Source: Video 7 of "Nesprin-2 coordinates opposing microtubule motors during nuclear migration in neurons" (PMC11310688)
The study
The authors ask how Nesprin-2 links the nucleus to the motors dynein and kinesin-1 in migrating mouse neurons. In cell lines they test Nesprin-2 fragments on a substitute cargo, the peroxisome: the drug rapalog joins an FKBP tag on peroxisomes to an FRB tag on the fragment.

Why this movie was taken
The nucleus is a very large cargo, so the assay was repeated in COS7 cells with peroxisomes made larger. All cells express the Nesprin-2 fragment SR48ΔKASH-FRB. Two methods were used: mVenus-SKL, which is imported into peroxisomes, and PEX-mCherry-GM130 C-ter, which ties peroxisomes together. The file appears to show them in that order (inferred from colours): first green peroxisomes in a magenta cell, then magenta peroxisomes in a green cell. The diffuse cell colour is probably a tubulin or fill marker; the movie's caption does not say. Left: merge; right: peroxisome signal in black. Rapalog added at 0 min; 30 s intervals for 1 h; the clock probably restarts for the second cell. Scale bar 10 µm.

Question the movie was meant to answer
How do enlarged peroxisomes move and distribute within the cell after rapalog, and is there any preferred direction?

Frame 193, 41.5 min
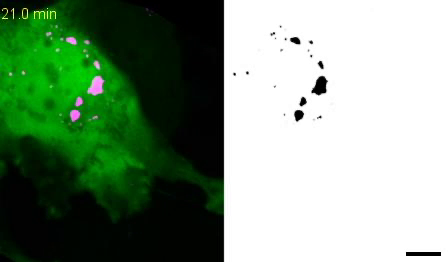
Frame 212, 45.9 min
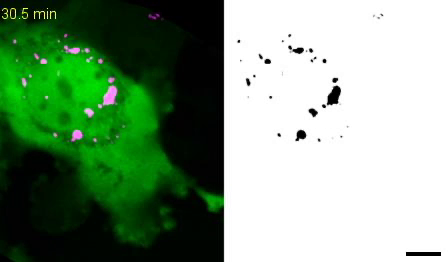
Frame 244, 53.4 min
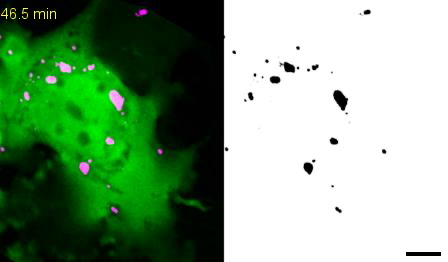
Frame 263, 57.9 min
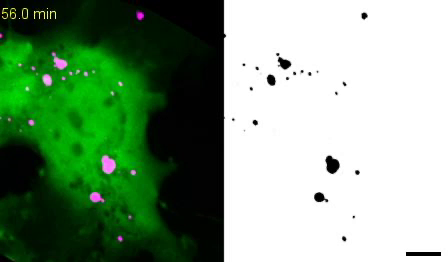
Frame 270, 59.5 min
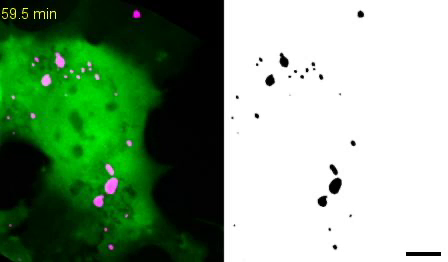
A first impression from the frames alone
The largest peroxisome mass travels farther and faster than smaller bodies going the same way. Seen: from 46.5 to 59.5 min the largest mass advances about 25 µm toward the process, while the smaller bodies ahead of it advance only about 10 µm, so it catches up with them. The pair on the opposite side of the nucleus hardly moves. This inverts the earlier pattern in which small bodies led. Established: a larger surface can hold more motors, and teams sustain longer runs against load. Inference: a big cargo may gain more from motor number than it loses to drag, which would suit a nucleus-sized load. The small bodies may instead have reached the end of usable tracks, or contracting cytoplasm may push the mass.

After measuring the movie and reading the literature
Largest peroxisome clump makes one late advance
In one cell the biggest clump of peroxisomes, after lagging beside the nucleus for 46 minutes, moved about 25 µm in 13 minutes and caught up with smaller bodies, but neither speed nor steadiness of movement rose with size in any cell measured.

What could not be tested comes first: this movie has no motor block, no no-rapalog control and no microtubule, Golgi or centrosome marker, and only one cell with GM130 clusters. The cause is therefore inferred.

The observation is real, once: one mass in one of two cells. Between 46.5 and 59.5 min the largest peroxisome mass moves 24.6 µm toward the process, while bodies ahead of it move 8-10.6 µm and the far-side pair hardly moves. The nucleus advances 3 µm, so the mass gains about 22 µm on it. No other body tracked that long in this cell went as far in 13 min; the best small one made 13.8 µm.

The meaning is smaller than the first reader suggested. For 46 min the same mass was slow and lost 6 µm on the nucleus. Over the whole hour it gains 15.5 µm, the second body about 12 (the second by hand). At short times it is not faster: small bodies have the quicker steps and an equal best 5-min displacement. Nor is it uniquely steady, since a small body reaches the same net-to-path ratio over 13 min (0.64 against 0.62).

Is size an advantage? I tested speed and persistence. Speed falls with area in the first cell and shows no useful relation in this one; in V4 SR48 it falls weakly. Persistence shows no relation with area in this cell, in the first cell, or in the five cells of V4 and V5. Jitter and broken tracks limit these tests, so they show no visible advantage rather than proof of none.

Is it merely carried? Texture behind it and on its nuclear side, a dark organelle ahead and a small body behind do not follow. But two of three labelled neighbours move partly with it, the right edge retracts, and flow in front could not be measured. Squeezing stays possible, about 20%. Reversal of a nuclear turn explains about 3 µm. A Golgi tether through GRASP65 is untested.

The mean rate, 31 nm/s, is far below the 0.93-0.96 µm/s of single SR48 peroxisomes, though averaged over minutes, but fits 25 ± 4 nm/s for phagosomes of 1-5 µm at all sizes, the nearest known result. The source paper shows this cell in Fig. S4C and reports only that size does not change direction.

My judgement: an ordinary large-cargo advance, probably motor-driven (about 55%), seen once; a size advantage is not supported.

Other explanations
1. Size advantage through more motors. For: the longest 13-min displacement belongs to the largest body (1 of 1 mass of this size); large phagosomes run more persistently. Against: no positive relation of size with speed in either cell here or with persistence in any of 7 cells measured; the same mass was slow for 46 min. About 7% as the main cause.
2. Bulk flow or squeezing by the retracting right edge. For: the edge retracts and two of three labelled neighbours move partly with the mass; flow in front could not be measured. Against: texture behind and on the nuclear side, the body behind and the dark organelle do not follow. About 20%.
3. Tether to the Golgi or centrosome. For: GM130 C-ter clusters through endogenous GRASP65. Against: nothing measured; there is no marker. About 10%.
4. Nuclear turning. The nucleolus pair turns back from 16.5 to 2.2 degrees in this window, in the direction of the mass. At 12 µm radius this is about 3 of 21.7 µm. About 3% as the main cause.
5. Small bodies reached the end of tracks: untested; the leading bodies still advanced about 10 µm. About 5%.

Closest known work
Nearest: PMC13507173 (opened). Phagosomes of 1-5 µm move at 25 ± 4 nm/s at all sizes because force rises with size to match drag. Same: speed of a large cargo and no size dependence. Differs: inward, dynein, macrophages, beads.
PMC5719076 (opened): large phagosomes move persistently to the nucleus, small ones both ways. Differs: inward, natural motors; I find no rise of persistence with size here.
PMC11310688 (source, opened): size does not alter direction bias.
PMC6533058, PMC10662051, PMC9545524: seen as search results only.
Left as new: only that one SR48 cluster of 11-18 µm² made a 25 µm advance past the nucleus; no new principle.

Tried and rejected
The first V4 size-speed analysis gave positive correlations for 5-min net speed, caused largely by static outline pixels; after masking pixels dark in over 90% of frames they were negative or nil. My first report proposed persistence rising with size; tested in checks and not found. The claim that neighbours did not follow the mass was narrowed, because two of three labelled ones partly did. The C nucleolus tracker is wrong before about frame 223, so only A and B served as the earlier nuclear reference. Texture flow ahead and to the right of the mass was not reliable. Two automatic tracks of the 80 px body failed and hand-read positions were used. Literature searches on the tether and on contraction gave no direct match.

